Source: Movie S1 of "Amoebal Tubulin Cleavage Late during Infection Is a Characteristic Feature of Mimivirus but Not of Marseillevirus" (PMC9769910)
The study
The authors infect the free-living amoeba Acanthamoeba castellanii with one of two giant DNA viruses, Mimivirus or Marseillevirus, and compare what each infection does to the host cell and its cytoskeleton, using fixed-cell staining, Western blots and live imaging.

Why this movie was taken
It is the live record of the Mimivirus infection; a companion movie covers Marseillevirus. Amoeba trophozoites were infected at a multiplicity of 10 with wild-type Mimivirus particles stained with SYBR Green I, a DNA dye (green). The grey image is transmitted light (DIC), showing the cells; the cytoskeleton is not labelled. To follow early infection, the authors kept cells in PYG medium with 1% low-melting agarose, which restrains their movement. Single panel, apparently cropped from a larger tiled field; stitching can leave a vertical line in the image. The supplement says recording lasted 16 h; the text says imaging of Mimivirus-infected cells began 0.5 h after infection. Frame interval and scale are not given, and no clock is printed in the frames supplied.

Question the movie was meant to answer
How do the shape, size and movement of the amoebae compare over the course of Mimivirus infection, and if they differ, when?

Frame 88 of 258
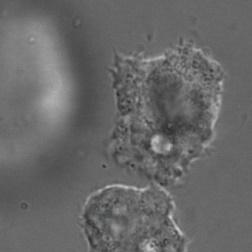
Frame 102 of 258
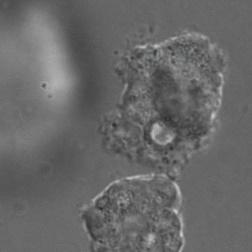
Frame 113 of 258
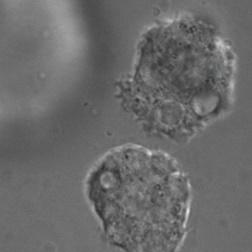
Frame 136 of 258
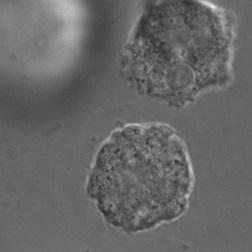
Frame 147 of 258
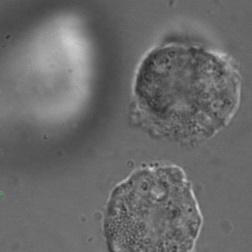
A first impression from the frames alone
The cell with the factory-like domain is not the first to fill with grains. Frames: the main amoeba holds a large dark, granule-poor domain at 88-103 and 111-125. The neighbour shows no comparable dark domain, yet it is the one with patches of fine, uniform grains at 140-159 and a dense rear patch at 169-170. The main cell becomes clearly stippled only by about 180. Known: a Mimivirus factory precedes and organises new virions, so the cell with the earlier large factory should fill first. Inference: the dark domain may be mostly cell thickness or a slow factory, the neighbour's factory may have been smaller or optically invisible, or the two cells differ strongly in the time from factory to virion. This weakens the reading of the dark domain as a factory and points to cell-to-cell variability.

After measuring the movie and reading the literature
Neighbouring amoeba shows virus-like grains first
In one pair of infected amoebae, the cell without the big dark patch shows fine virus-like grains first, but a changing focal plane and unsynchronised infection can both explain this, and the movie cannot tell them apart.

What cannot be settled comes first. This is one pair of cells in one plane, with no depth series, no DNA or capsid signal and no usable clock.

The first reader noticed that the upper of two Mimivirus-infected amoebae carries a large dark domain early, while the lower one shows fine uniform grains, presumably virions, first. The order is in the pixels, in 1 of 1 usable pair. A score tuned to the grain spacing is high in both fully stippled cells at 220 and zero in all 13 masks before 131. The neighbour turns clearly positive at 137; the main cell stays at zero through five clips and turns positive at 171. The dark domain is also real: 26-36% of the main cell's core at 82-125, against 5-12% in the neighbour.

What the order means is open. The film is spliced, and the two largest jumps in this interval, at 137 and 171, are exactly where the two cells turn positive. At 171 the neighbour also darkens abruptly, as a refocus might give. Blurring the neighbour by 0.8 pixel erases its grains, so small focus differences matter. An earlier study described virions in a layer at the bottom of tall infected cells, with the factory above, and non-synchronised infection.

Measurements also speak against a pure focus account. The main cell's lighter zone, which has better contrast, shows no grains in five of five clips at 137-166. When grains do appear at 171 they are in its dark and light zones alike, at lower contrast than before. So darkness alone does not hide them. Either the main cell really was later, as unsynchronised infection would allow, or its grains lay in a plane not imaged. I cannot separate these.

The dark domain grows to 60% of the core as the cell rounds. That suggests cell height rather than a fixed body, and the paper reports that infected cells gain height; height was not measured here. A factory may still lie within it. The neighbour probably had a factory too: at 137-140 a granule-poor disc is ringed by grains, and the authors print VF on both cells at 8 h. No such disc was identified earlier, so early factory sizes cannot be compared.

The paper shows the pair in Fig 3A but does not compare them, and its printed times disagree with movie order. The other movies are uninformative. The reader's caution is fair, but its premise, that a larger early domain should fill first, remains untested. Depth series with DNA and capsid stains on many pairs would decide.

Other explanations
1. A real difference in time from factory to virion, beyond ordinary stage difference (about 10%). For: zone test. Against: n = 1 pair, no factory marker, no clock.
2. The dark domain is only rounding height and contains no factory (about 40%; a separate question from the order of grains). For: growth to 0.60 of the core. Against: at 82 and 125 it is a compact disc with a lighter centre; authors print VF on this cell at 8 h.
3. The neighbour had no factory (about 5%). Against: a round granule-poor centre ringed by grains at 137-140, and the authors' VF label at 8 h. That disc could instead be nucleus or vacuole; not tested. No such disc was identified in the neighbour at 88-118, so an early neighbour factory remains unseen.
4. The neighbour's onset is wholly made by the refocus at 137 (about 15%). For: same frame. Against: faint rise already at 131 (area above 0.45 is 0.07, against 0.01-0.03 earlier), though the main cell also reaches 0.04 there, and the patch persists over 142, 147 and 161 jumps.
5. Identity swap between 82 and 219 (about 3%): both cells and the out-of-focus blob move together. After 219 the pair may be different.

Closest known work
PMC1828621 (opened), nearest. Same: Mimivirus factory and virions under DIC; non-synchronised infection, with several factory types present at one time; infected cells about 10 um high, and the plane decides whether factory top or virion layer is seen. Differs: fixed A. polyphaga, no live pair. What is left as new: only one live example of the order in a pair, without a marker.
PMC12282054 (opened, passages): factory stages in fixed cells; infection synchronised by spinning.
PMC8552732 (opened, passages): population rounding kinetics; no grain timing in the passages read.
PMC3667779 and PMC6988830 (search results only).

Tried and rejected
Whole-cell texture RMS: rejected because cells merged into one mask and ordinary granules were mixed with grains. Real time axis from Fig 3A: rejected, labels disagree with movie order. Green channel as factory DNA: no usable signal, mean excess about zero after the first clips. S3 and S4 as repeats: cells already full. My first account, that the main cell's dark dome simply hides its grains by defocus, was weakened by the zone test and its probability lowered.

